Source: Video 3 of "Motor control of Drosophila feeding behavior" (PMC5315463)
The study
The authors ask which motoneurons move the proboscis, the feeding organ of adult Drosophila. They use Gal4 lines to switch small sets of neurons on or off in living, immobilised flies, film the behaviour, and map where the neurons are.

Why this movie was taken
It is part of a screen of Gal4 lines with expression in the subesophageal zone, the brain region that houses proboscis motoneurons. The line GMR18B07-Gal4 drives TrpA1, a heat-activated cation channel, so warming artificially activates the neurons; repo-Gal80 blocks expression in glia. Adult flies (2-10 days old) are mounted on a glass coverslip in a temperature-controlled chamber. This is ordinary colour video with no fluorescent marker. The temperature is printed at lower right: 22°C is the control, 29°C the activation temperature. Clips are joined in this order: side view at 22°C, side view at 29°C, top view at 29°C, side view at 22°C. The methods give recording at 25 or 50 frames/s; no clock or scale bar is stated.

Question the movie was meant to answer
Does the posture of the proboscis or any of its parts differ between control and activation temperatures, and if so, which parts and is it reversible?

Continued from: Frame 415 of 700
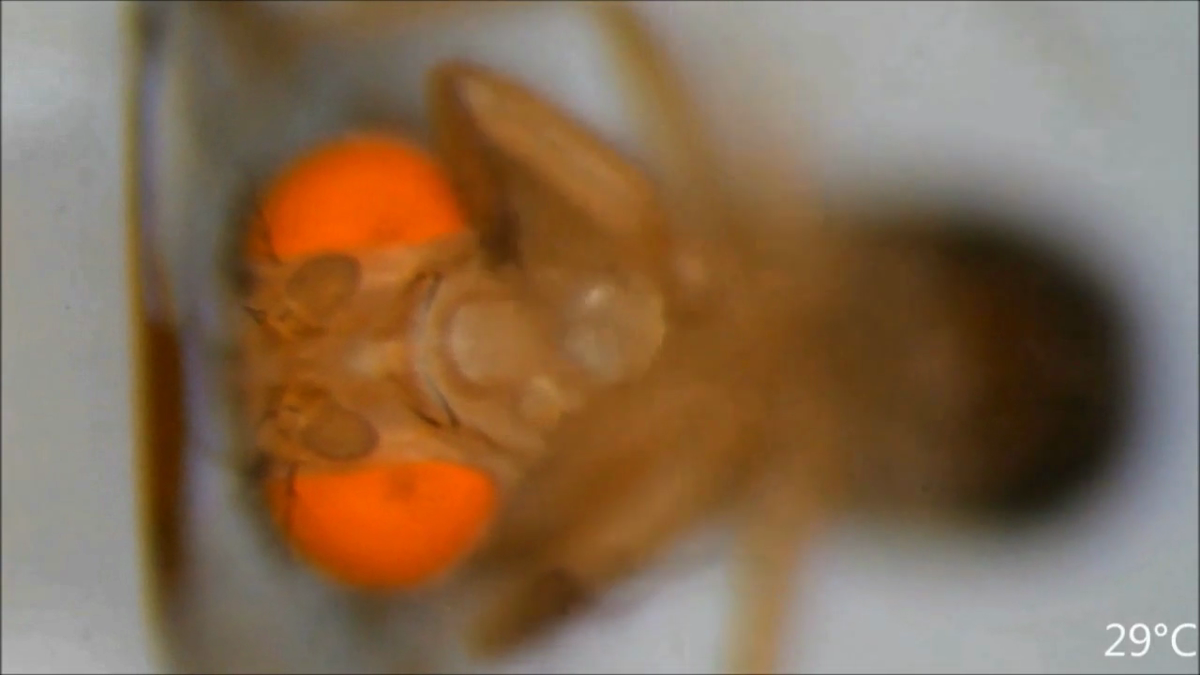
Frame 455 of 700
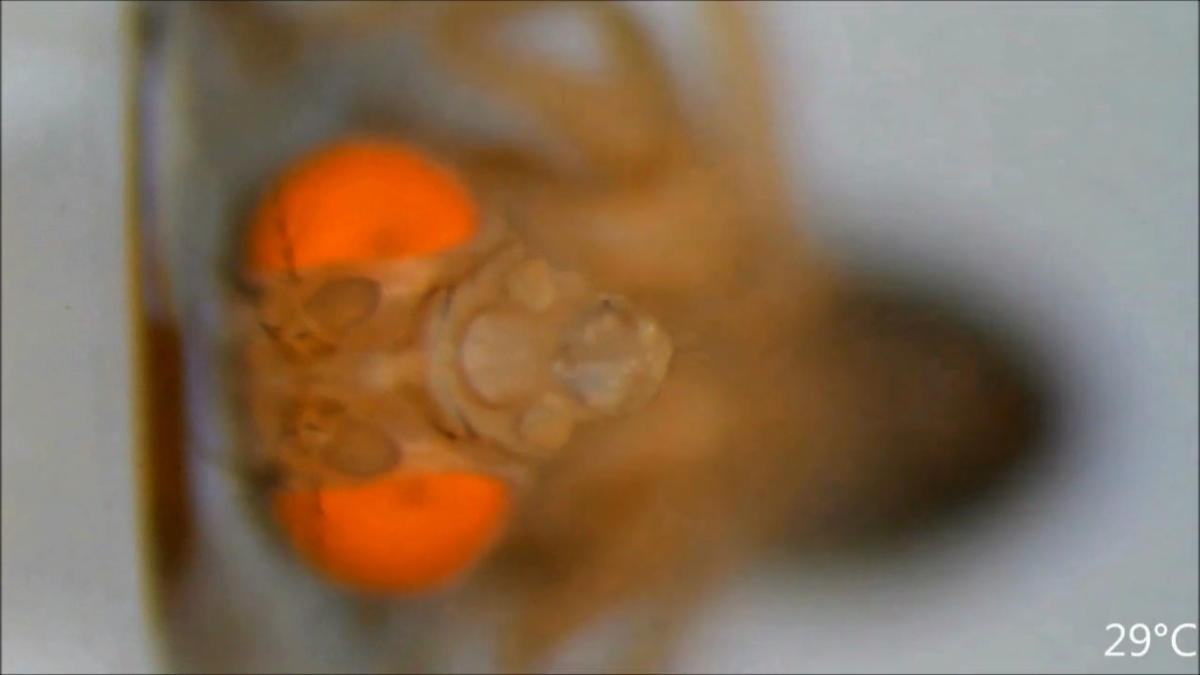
The warmed fly keeps its rostrum protracted for another 0.8-1.6 s, if playback matches the recording rate, while the labella at its tip appear to change shape. At first one foreleg still reaches over the rostrum and labella. Once it clears the mouth, both maxillary palps flank the rostrum almost evenly, which strengthens the case for balanced bilateral drive. The pale plate between face and labella is probably the clypeus, the front sclerite of the rostrum, and it stays aligned with the face.

The labella look rounded through much of the interval and lean to one side as the head rolls gradually on the neck. When the head rolls back by about 12° within a few frames, they swing toward the midline and look more angular, with a wedge-like marking. A changed view of a haustellum that points toward the viewer is thus the simplest explanation, although a small haustellar or labellar movement cannot be excluded. Their overall width does not clearly increase, so this is not wide spreading.

Meanwhile the forelegs fold and unfold beside the eyes. The abdomen stays broad and shortens slowly, then narrows and draws in abruptly at the very end. Rostrum posture follows neither movement, as tonic protractor drive would predict.

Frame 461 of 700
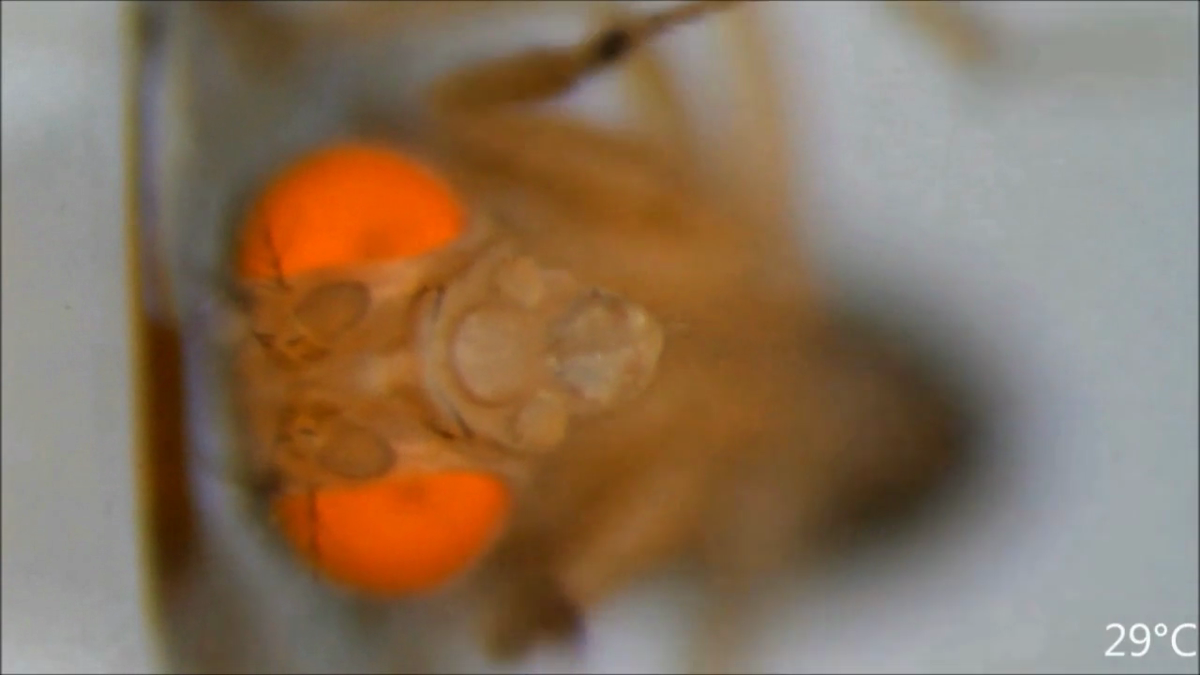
The warmed fly makes another fast leg-and-abdomen movement, within about 0.12-0.24 s if playback matches the recording rate, and its rostrum stays protracted. The foreleg beside one eye folds and re-extends. Then, almost at once, the opposite foreleg's distal part appears beside the other eye and the abdomen tip draws in abruptly, by shortening or bending along the line of sight. This near-coincidence suggests a shared struggle command to leg and trunk muscles, as at 22°C. The dark spot on that foreleg, near the start of the thin tarsus, could be a male sex comb, which would fit the dark abdominal tip.

Clypeus, palps and labella shift slightly together with the head, without clear folding or extension at the proboscis joints, again consistent with tonic protractor drive. The labella do not widen, and their midline marking varies between frames, as a slightly different viewing angle or changed lighting would produce.

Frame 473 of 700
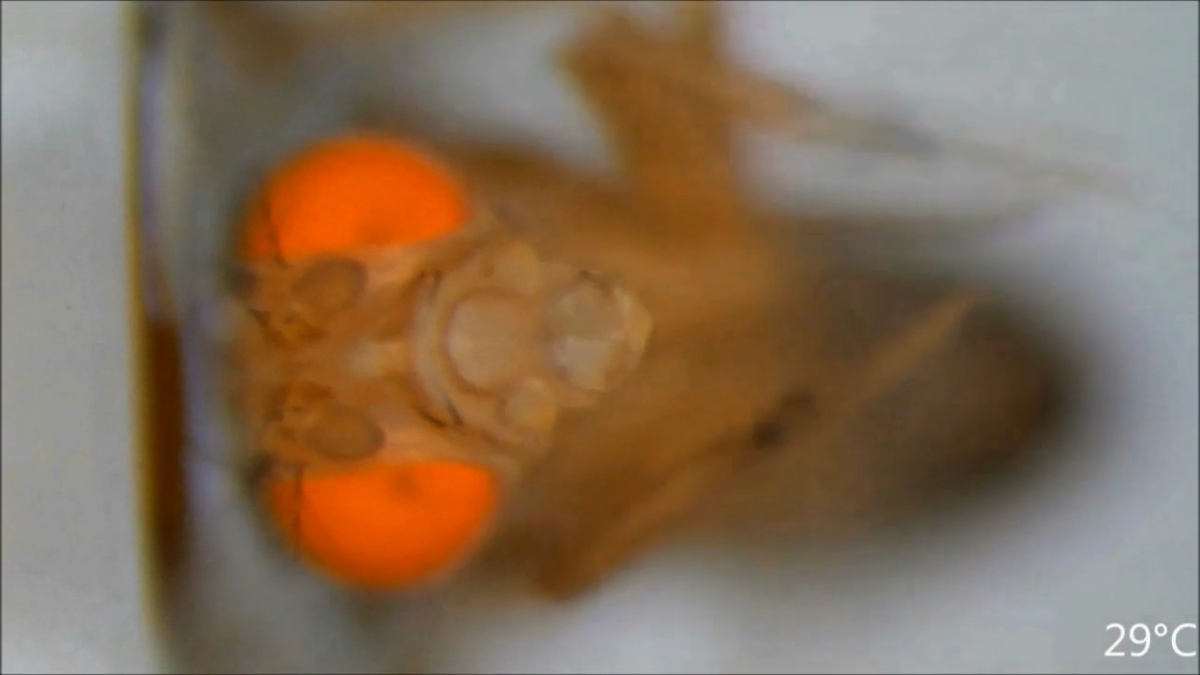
The warmed fly goes through a whole curl-and-release cycle of trunk and forelegs in about 0.24-0.48 s, if playback matches the recording rate, with its rostrum still protracted. The abdomen first keeps drawing in, until it barely shows beyond the legs while the forelegs stay beside the eyes, then lengthens rapidly beyond its starting extent. As it turns outward, one foreleg sweeps toward the abdomen and refolds; the other then unfolds and lies across the abdomen, and by the end the first has swung outward as well. This staggered order fits a loosely coordinated struggle, with flexors giving way to extensors, rather than one simultaneous command to all muscles.

Each foreleg shows a dark spot near the start of its tarsus, strengthening the sex-comb reading and thus that this fly is male.

Clypeus, palps and labella shift mostly with a small head movement. The labella's markings change but their width does not clearly increase. Protraction outlasting both phases of the limb and trunk cycle again favours tonic drive from GMR18B07 activation.

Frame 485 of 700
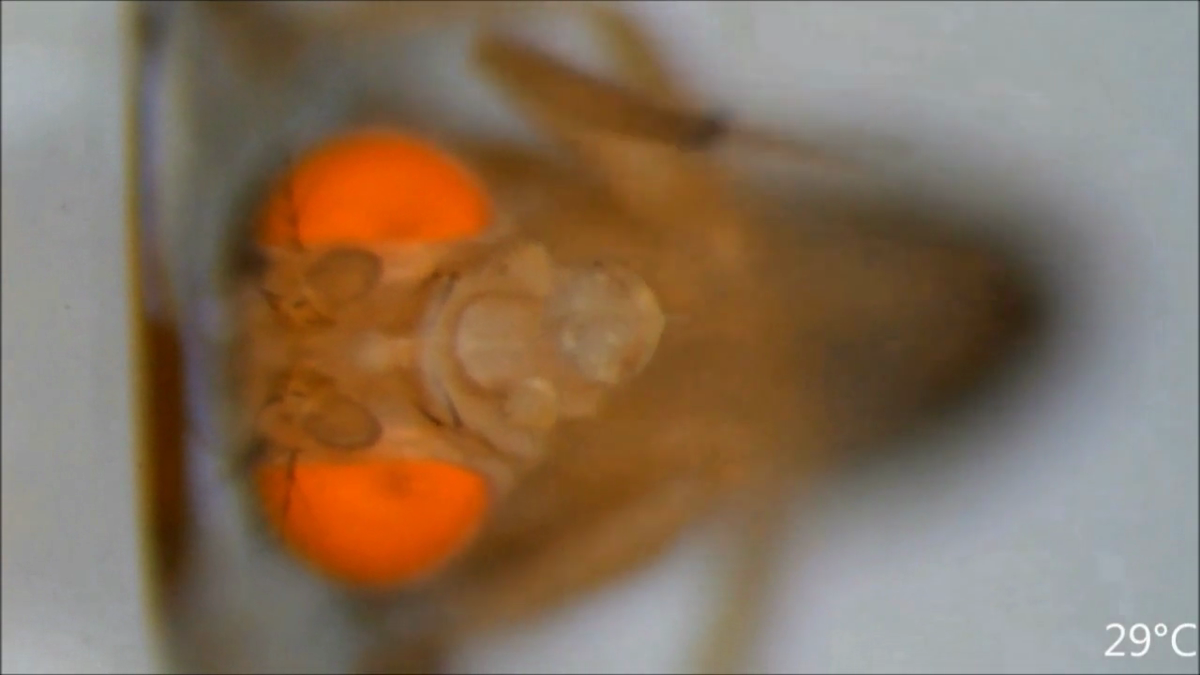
The warmed fly runs its forelegs through another fold-and-extend cycle in about 0.24-0.48 s, if playback matches the recording rate, while its rostrum stays protracted. The leg lying across the abdomen folds beside the eye, briefly sweeps outward, refolds, then moves outward away from the mouth. The opposite foreleg first holds still with tibia and tarsus in line, swings away from the head, and returns to nearly the same posture. The legs are thus only loosely coordinated, as expected for struggling and not for grooming, in which they would rub together or stroke the mouthparts.

The abdomen makes a smaller excursion than before. It shortens, reaches out again, then draws in, tapering and bending to one side, probably through unequal trunk muscle contraction.

The head straightens on the neck and carries clypeus and palps with it. The labella end slightly off the facial midline, perhaps from a small tilt or the changed view, but they do not clearly spread or withdraw. Tonic rostrum protraction remains the simplest reading.

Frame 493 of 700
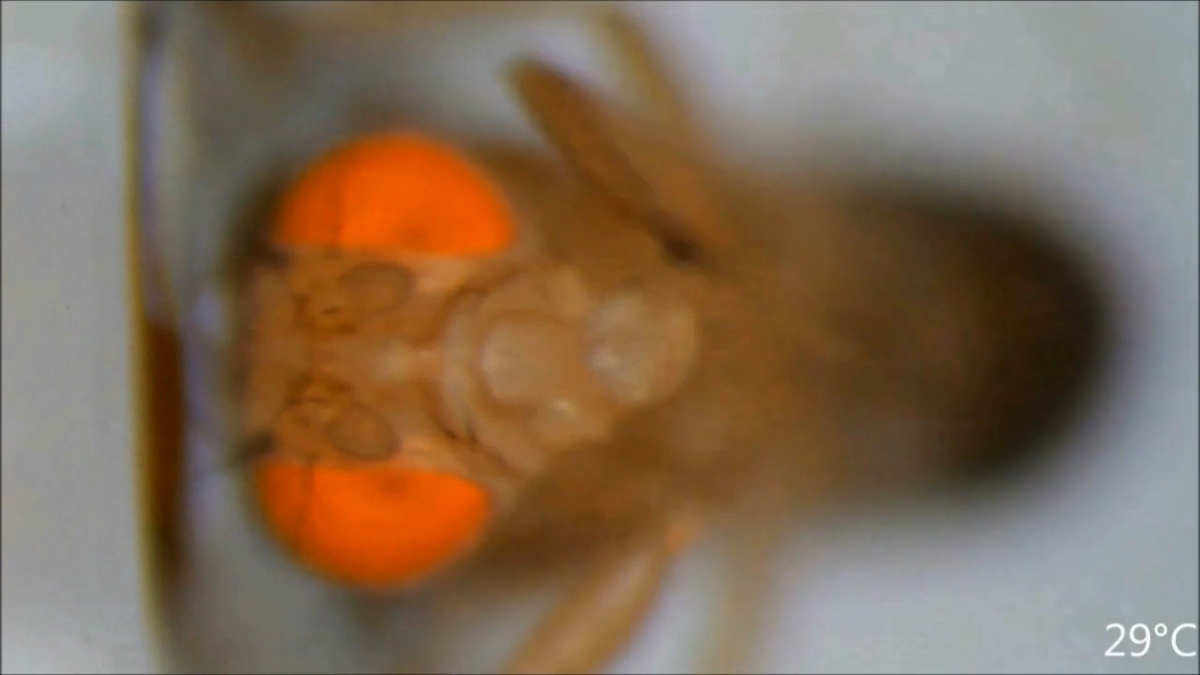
The warmed fly shifts its trunk, forelegs and head within about 0.16-0.32 s, if playback matches the recording rate, while its rostrum stays protracted. The abdomen first draws in a little further and bends to one side, then swings back toward the body midline and reaches out longer and much broader. Unequal trunk muscle contraction followed by release probably explains this, with some broadening due to tilt toward or away from the viewer.

The foreleg beside one eye moves fast enough to blur, then refolds with its presumed sex comb close to the labella, while the opposite foreleg swings outward. No stroking of the mouthparts follows, so this still looks like struggling.

The head also turns, bringing one eye further toward the abdomen than the other. Clypeus, palps and labella move largely with it, and the clypeus-to-labella spacing hardly changes. The labella look rounder but no wider, which a new viewing angle could produce. Tonic protractor drive remains the best reading.

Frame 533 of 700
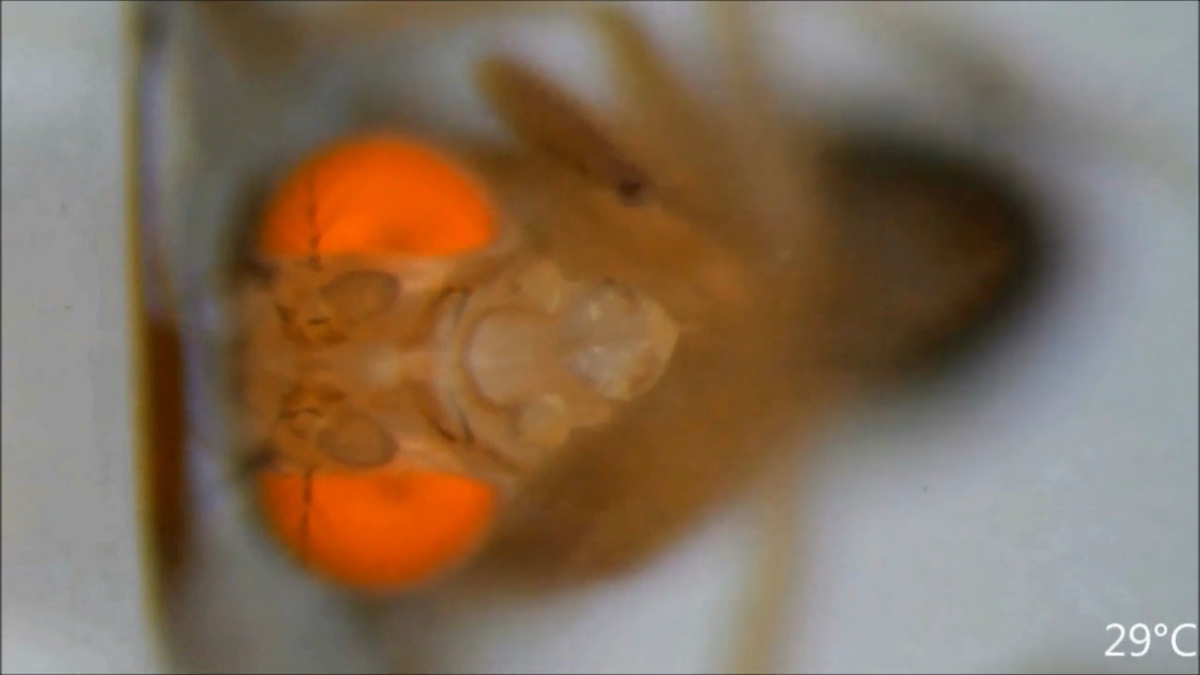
The warmed fly's rostrum stays protracted for another 0.8-1.6 s, if playback matches the recording rate, while the labella at its tip alternate in appearance. They are rounded at first, become more angular with a pointed rim and midline markings, round off again, then return to the angular form. These changes keep time with small turns of the head: whenever the face turns a little toward one side, the labella swing nearer the midline and look angular, and when it turns back they lean aside and look round. Because the haustellum projects toward the viewer, even a small head turn should shift and foreshorten its tip, so viewing angle probably explains most of the alternation. Weak labellar or haustellar muscle activity accompanying the head turns remains possible. The labella do not clearly widen, and clypeus-to-labella spacing varies by only a few percent, so neither wide spreading nor haustellum extension is evident.

One foreleg meanwhile repeatedly refolds beside the eye, at one point reaching out across the abdomen, while the other folds in and stays near the head. The abdomen remains broad and extended until late, then quickly narrows, draws in and bends sideways as the head straightens. Rostrum posture follows neither movement, again favouring tonic protractor drive.

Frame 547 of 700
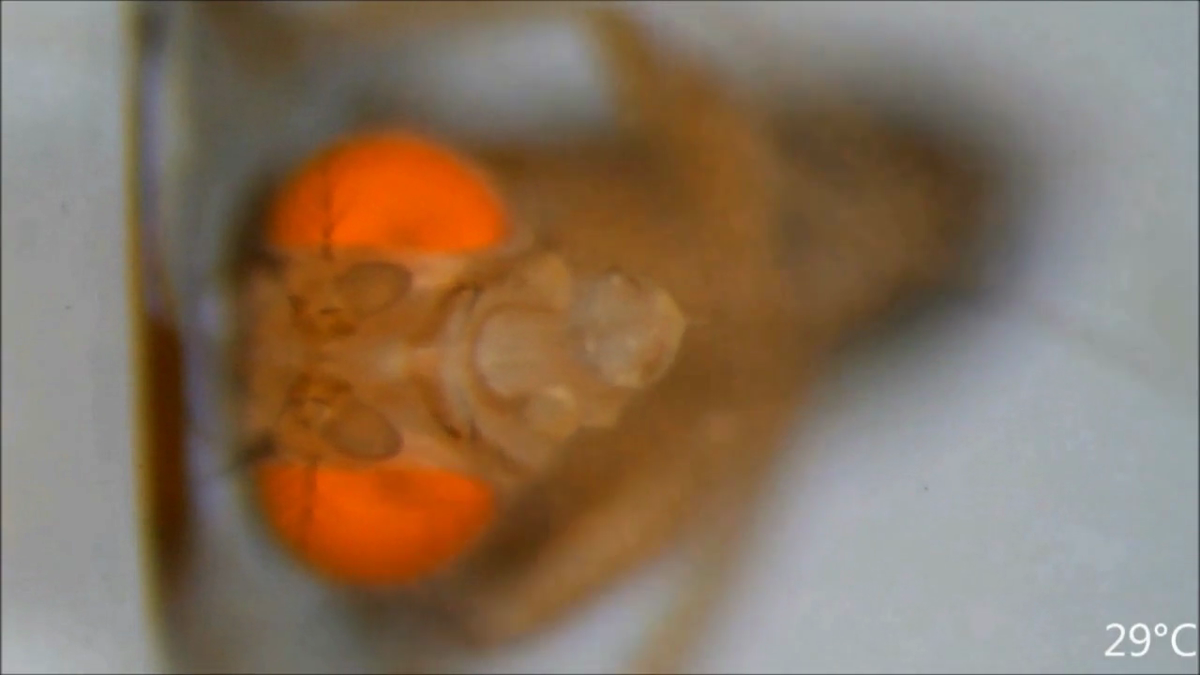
The warmed fly bends or rolls its abdomen and cycles its forelegs within about 0.28-0.56 s, if playback matches the recording rate, with its rostrum still protracted. The foreleg beside one eye unfolds, reaches across the abdomen, then withdraws and refolds before swinging away again. The opposite foreleg opens outward later and folds back by the end, so the two legs are again only loosely coordinated.

The abdomen narrows and bends further to one side throughout, and its visible surface becomes paler, at first intermittently and most strongly at the end. Trunk muscles are probably rotating the pigmented tergites away and exposing the lighter underside, although blurred legs lying over it could add to the effect.

The head turns slightly, and clypeus, palps and labella move with it at nearly constant spacing. The labellar outline changes a little without clear widening. The rostrum does not follow this twist either, which again fits tonic protractor drive.

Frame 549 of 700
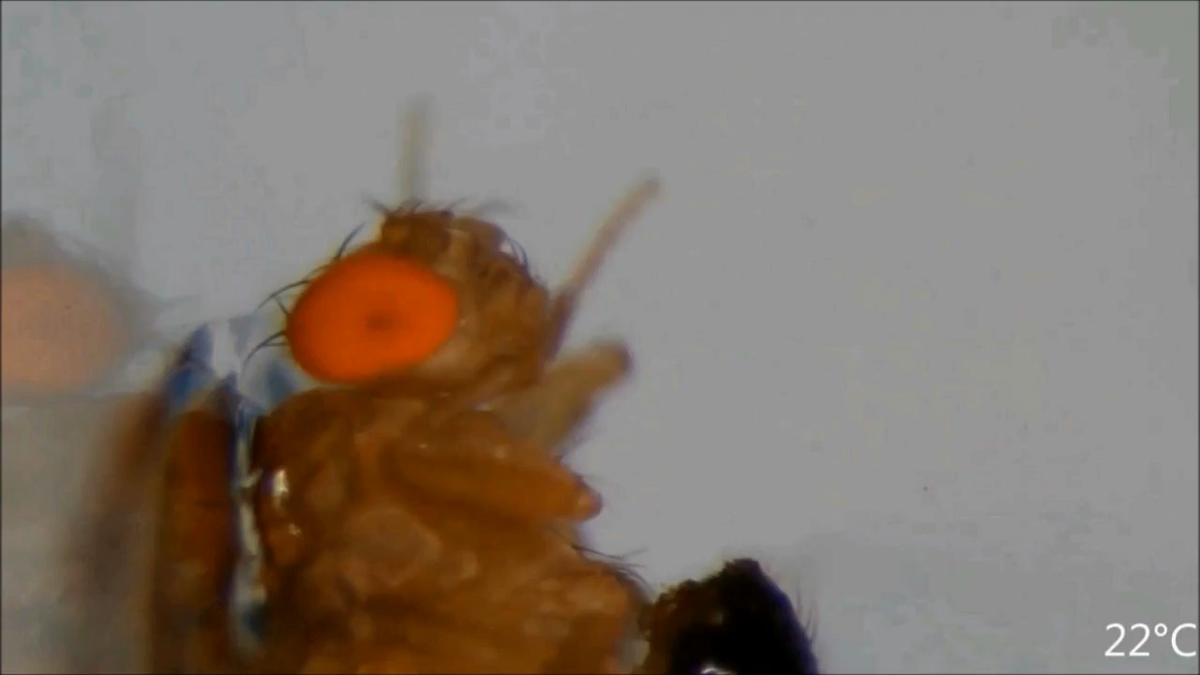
The fly is back at 22°C in side view, and its rostrum no longer stands out from the head, which suggests that heat-evoked protraction is reversible. The mouthparts again form only a compact, rounded bulge beyond the facial bristles, with no thick stalk, forward-bent haustellum or labellar cap leading out of it. With TrpA1 mostly closed, GMR18B07 neurons probably stop firing in excess, so the rostrum protractors relax and retractor muscles, perhaps with cuticle elasticity, fold the organ under the head.

The blurred, blunt projection just below the face could pass for a rostrum. It lies between face and near foreleg coxa and seems to come from behind the thorax, so it is more likely the far foreleg's coxa, with slender leg parts rising beyond the face and behind the head. The dark abdominal tip is again curled beneath the thorax.

The cut hides the withdrawal itself, so its speed and joint order are unknown, and these first frames cannot show whether retraction lasts.

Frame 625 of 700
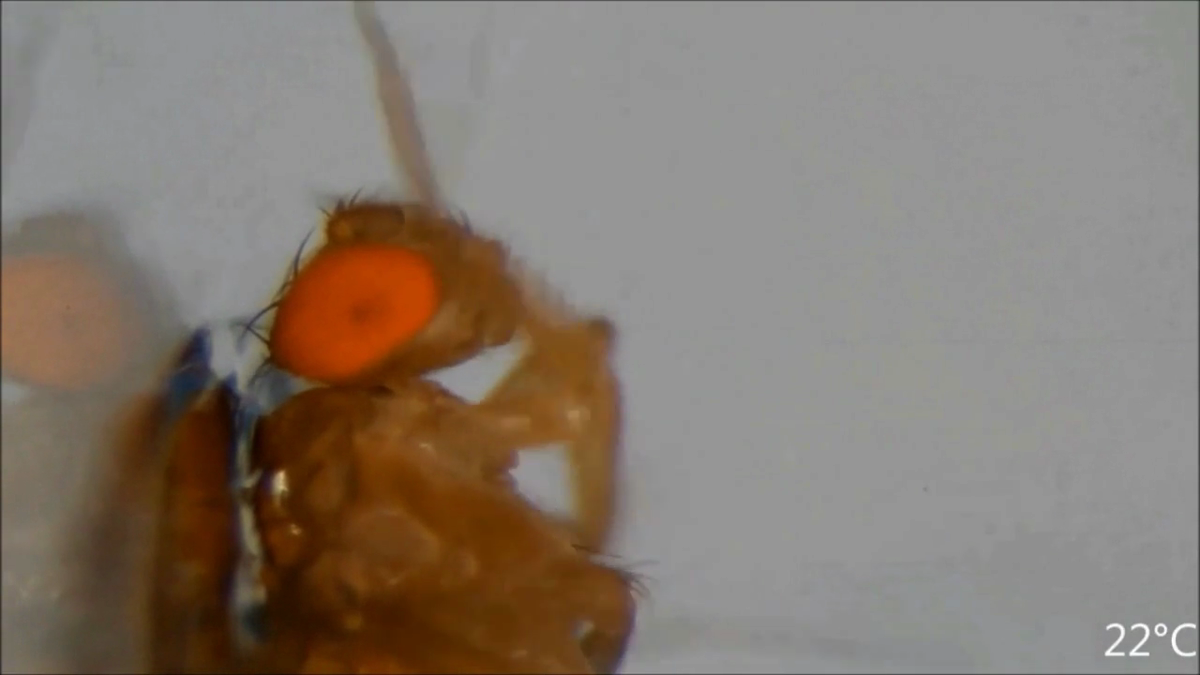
The fly keeps its proboscis folded at 22°C while the legs and trunk struggle, so the return to baseline is now seen to last, for about 1.5-3 s if playback matches the recording rate. Early on the abdomen uncurls out of view and the head pitches back up, releasing the flexed posture.

The best evidence comes next, when both forelegs sweep down and away from the head. The whole face is exposed, and the mouthparts form only the compact bulge beyond the facial bristles, with no rostrum, haustellum or labella projecting. This also supports my reading of the earlier blunt projection as a foreleg coxa. The forelegs then fold back up and hold a bent posture against the face, much like the limb that mimicked a lifted rostrum in the first control clip. Its arms run back to the thorax, and a gap remains beneath the head.

Struggling thus persists while protraction does not, as expected if GMR18B07 firing falls once TrpA1 closes and retractor tone, perhaps with cuticle elasticity, keeps the organ folded. Small movements inside the mouthparts would be missed.

